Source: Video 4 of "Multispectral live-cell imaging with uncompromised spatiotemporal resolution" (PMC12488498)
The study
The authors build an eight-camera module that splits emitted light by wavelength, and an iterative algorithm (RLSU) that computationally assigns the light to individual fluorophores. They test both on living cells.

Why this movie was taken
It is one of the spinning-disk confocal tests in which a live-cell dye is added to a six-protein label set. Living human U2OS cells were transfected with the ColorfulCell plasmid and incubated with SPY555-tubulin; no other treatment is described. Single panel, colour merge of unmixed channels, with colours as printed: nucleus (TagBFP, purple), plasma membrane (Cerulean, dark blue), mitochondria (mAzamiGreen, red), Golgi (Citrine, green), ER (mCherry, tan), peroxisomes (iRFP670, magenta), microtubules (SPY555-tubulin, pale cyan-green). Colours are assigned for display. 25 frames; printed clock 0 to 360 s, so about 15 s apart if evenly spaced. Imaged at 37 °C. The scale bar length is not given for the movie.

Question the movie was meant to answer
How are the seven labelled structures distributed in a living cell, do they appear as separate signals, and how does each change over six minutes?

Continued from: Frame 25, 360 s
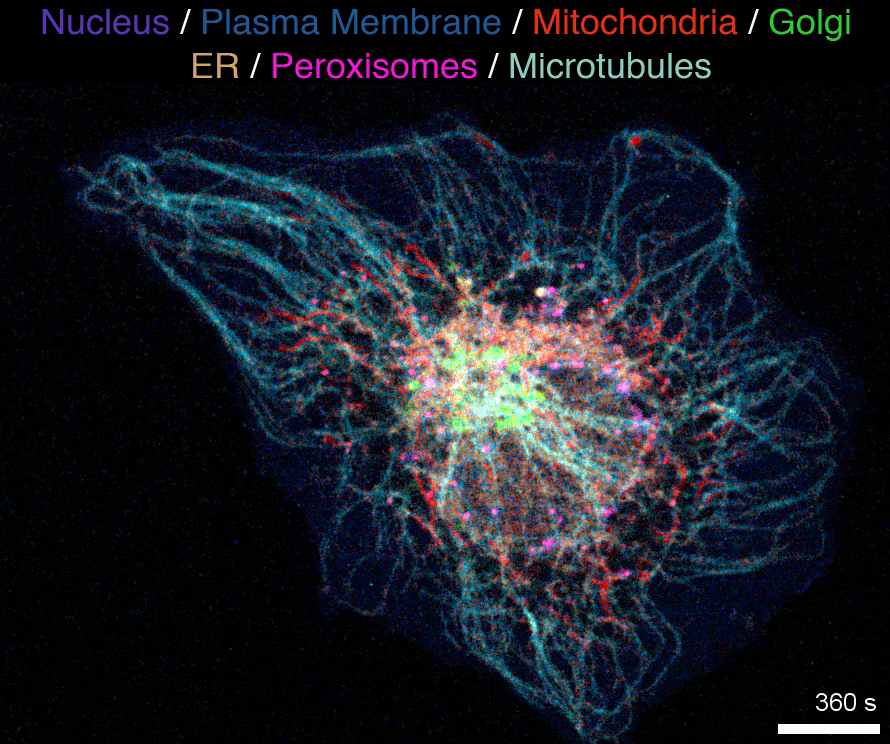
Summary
This interphase U2OS cell keeps its organelles in place with a microtubule array centred on the Golgi, while individual filaments and organelles rearrange within it. Known motor biology explains the layout: dynein gathers Golgi membranes inward, and kinesins help extend mitochondria and ER outward. From 0 to 360 s the Golgi stays between two nuclear regions and the margin barely moves. At the arm's tip, microtubules gather from 75 s into an arched bundle that is thickest from 120 to 240 s, while the looser loops draw back toward the cell body. Peroxisomes mostly jostle locally, as in other cells, where only about 5% were moving fast along microtubules (PMC5888202). One creeps along a filament toward the Golgi until 135 s and then stops; others gather at the right nuclear flank by 165 s, thin at 210 s and gather again from 285 s. Two outer mitochondria become joined by 105 s and stay so, a straight one draws in its outer end, and a third breaks into pieces after 165 s; fusion and fission are plausible but unproven. Bundles converging on the Golgi sharpen from 240 s and spread into strands by 360 s. Whole-field brightness changes and small focus shifts probably contribute to some of these changes.

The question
The movie answers partly. At 0 s and 360 s the Golgi cluster, mitochondrial threads, peroxisome puncta and microtubules are separately recognisable, and plasma-membrane signal forms a faint sheet beyond the filaments. ER concentrates around the nuclei, but mitochondrial signal overlaps it there. The nuclear marker cannot be isolated in this merge, although it shows clearly in the same label set without the tubulin dye, so the nuclear regions are inferred mainly from surrounding structures. Microtubules reshape most clearly (0, 120, 255 s); peroxisomes regroup (135, 165, 210, 300 s) and peripheral mitochondria join, bend or withdraw (90–105, 165–225 s); Golgi and plasma membrane change little in position. Microtubule signal gains on the mitochondrial and peroxisome signals, partly in one abrupt step between 180 and 195 s, so brightness cannot be read as amount. Individual channels and controls would be needed to judge crosstalk, and ER and nuclear dynamics remain unresolved.

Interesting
1. The microtubules at the arm's tip draw back from it and stack into an arch, although faint membrane and filaments still reach it. Motors or actin flow might be pulling buckled microtubules inward. The displacement is fairly certain, the cause is not; EB3 and actin imaging, with dynein or myosin II inhibition, would test it.

2. Two compact mitochondrial-marker bodies start at the upper margin beside microtubules. One elongates by 120 s, shrinks by 150 s and is almost gone by 330 s; the other persists throughout, dimmer. They may be mitochondria docked to supply local ATP, or damaged fragments. Their different fates are clear, their cause and function speculative; a membrane-potential dye, a Miro1 or syntaphilin test, z-stacks and longer tracking could distinguish these.

3. A multi-label spot beyond the perinuclear mitochondria barely travels, and peroxisome signal lies against or beside it from 165 s to the end. It may be a lysosome contacting peroxisomes, as known in other mammalian cells, where such contacts pass cholesterol to peroxisomes (PMC7344225), or autofluorescent material. Confidence in the proximity is high, in contact low; LAMP1 labelling, untransfected controls and z-stacks would help.

